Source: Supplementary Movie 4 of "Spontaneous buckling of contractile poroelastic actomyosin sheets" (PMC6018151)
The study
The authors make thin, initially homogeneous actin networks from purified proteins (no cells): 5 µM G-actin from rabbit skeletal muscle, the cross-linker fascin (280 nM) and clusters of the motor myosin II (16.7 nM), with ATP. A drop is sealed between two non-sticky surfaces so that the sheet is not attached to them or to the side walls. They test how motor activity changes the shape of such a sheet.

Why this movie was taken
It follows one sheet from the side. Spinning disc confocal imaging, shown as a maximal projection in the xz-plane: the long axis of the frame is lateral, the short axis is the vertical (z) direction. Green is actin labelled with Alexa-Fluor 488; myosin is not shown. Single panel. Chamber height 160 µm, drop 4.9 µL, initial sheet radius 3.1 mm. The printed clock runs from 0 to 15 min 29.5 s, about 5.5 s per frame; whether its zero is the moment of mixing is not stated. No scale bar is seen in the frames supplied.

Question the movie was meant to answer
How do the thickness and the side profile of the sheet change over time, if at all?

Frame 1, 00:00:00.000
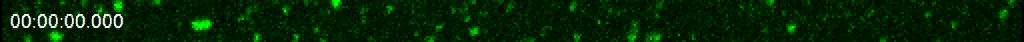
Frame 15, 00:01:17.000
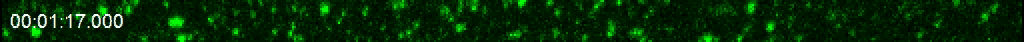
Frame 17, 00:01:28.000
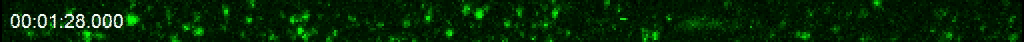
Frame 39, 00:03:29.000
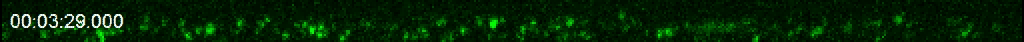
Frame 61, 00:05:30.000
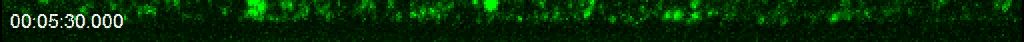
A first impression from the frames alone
The network compacts through its thickness minutes before it shortens laterally. Frames: from about 00:30-00:40 clumps converge vertically, and between 01:28 and 03:29 vertical gaps fall to roughly 40%, while lateral gaps hold until about 03:50. Lateral shortening then speeds up, peaking near 06:00. Myosin stress in a homogeneous gel has no obvious preferred direction, so the order needs a cause. Established: a poroelastic gel drains fastest over its shortest path. Inference: drainage through the faces releases vertical strain first, and lateral strain waits for edge drainage, for a contraction front from the rim, or for longer-range connectivity. In a sheet 160 µm by 6.2 mm these predict different lags.

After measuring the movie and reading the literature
Active gel thins before it shrinks sideways
One free-floating sheet of purified actin and myosin loses most of its thickness in about three minutes and only then starts to shrink strongly sideways, which the source paper already reports, plots and models for this same sheet.

What cannot be tested comes first. The movie shows one gel, the second movie opened shows the same gel, and none of the listed movies is described as a motor-free control or a height series of the lag. The sequence is seen in 1 of 1 gel; its cause is not tested here.

The sequence itself is real. Clumps begin to converge vertically at about frames 5-8, reach 5-6% per frame, and slow to 1-2% per frame by frames 25-36. Vertical gaps fall to 0.65 over frames 8-14 and to 0.49 over frames 17-38, so the reader's 40% for the second interval is nearer 50%. The two together give 0.31, matching the published 160 to about 50 µm. Over the same time lateral distances vary by no more than about half a percent per four frames, including a small contraction of 0.2-0.3% at frames 10-14. Lateral shortening becomes steady at about frames 33-40, accelerates from frame 40 and peaks near 2.9% per frame around 06:00.

Controls support this. Imposed lateral strains are recovered, late frames give no consistent vertical strain while a small lateral strain is detected, and reversing time flips the sign in 6 of 6 pairs. Small late vertical strains remain uncertain. Upper clumps sink while lower ones rise in 23 of 23 fitted frames, which argues against settling. A top view shows no sizeable contraction along either axis in its frames 5-9, though it cannot be tracked through lateral onset.

The paper already says that lateral contraction began only after vertical contraction was essentially complete. It plots this for the same gel, gives relaxation times of 32 and 105 s, and repeats it in a supplementary legend. Its theory of a solvent-filled slab has a fast vertical and a slow lateral mode.

The reader's interpretation is broadly the authors' and is partly supported. Three points weaken its detail: the theoretical fast rate does not depend on height, the observed time ratio is mild, and in other gels the mesh is about 50-65 µm, so the sheet may be only one to three meshes deep (inference). A rim-started front probably contributes to the lateral delay (inference).

A very small in-plane stretch appears in some intervals, but the fastest-thinning interval shows the opposite, so I give it little weight. The finding scores low because it is the source paper's own result.

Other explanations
1. Settling. Against: upper rows move down (+0.6 to +1.5 px/frame) while lower rows move up (-0.1 to -1.1) in 23 of 23 fitted frames. Later the convergence level sits low (row about 29 of 42), so some net sinking is possible as well. About 3% as main cause.

2. Drift, field change, splice or fitting error. Against: relative strain inside unspliced intervals, synthetic, late-frame and time-reversal controls. About 2%.

3. Contraction front from the rim arriving late. For: lateral contraction starts at the boundary; translation grows just before lateral strain at frames 39-41. Against: the authors tracked a spot near the boundary and it also starts late, at about 280-300 s. My region's distance from the rim at that time is not known. About 40% that it contributes, 10% as main cause.

4. Connectivity threshold or bundle reorganisation. For: in another gel a reorganisation phase (240-308 s) precedes macroscopic contraction. Not tested without a cross-linker or motor series. About 15% as main cause.

5. Polymerisation flow or other motor-free densification: no control available. About 5%.

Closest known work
PMC6018151, the source paper (opened): same gel, same observation, already plotted and modelled. Nothing of substance is left as new; I add only independent strain values.

PMC3388086 (opened by keyword): actin/fascin/myosin gel contraction; no thickness-then-lateral sequence in the passages found.

PMC5067607 and PMC5007339: seen only as search openings, not opened; in-plane boundary and telescopic contraction.

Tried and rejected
A dead pause of about 40 s between the two phases: seen in the first fits, rejected after controls, refits and edge tracking. Settling as main cause: rejected. Lateral onset hidden because only one axis was imaged: not supported by the two-axis top view up to Movie 5 frame 9, though onset itself could not be tracked there. My earlier statement that the sheet stretches while thinning is fastest: withdrawn, since frames 10-14 go the other way. Integer tile fits in Movie 5 at field changes gave unusable strains. Vertical fits after frame 43 are unusable because the band is cropped and the field jumps. First scripts failed or returned nothing.

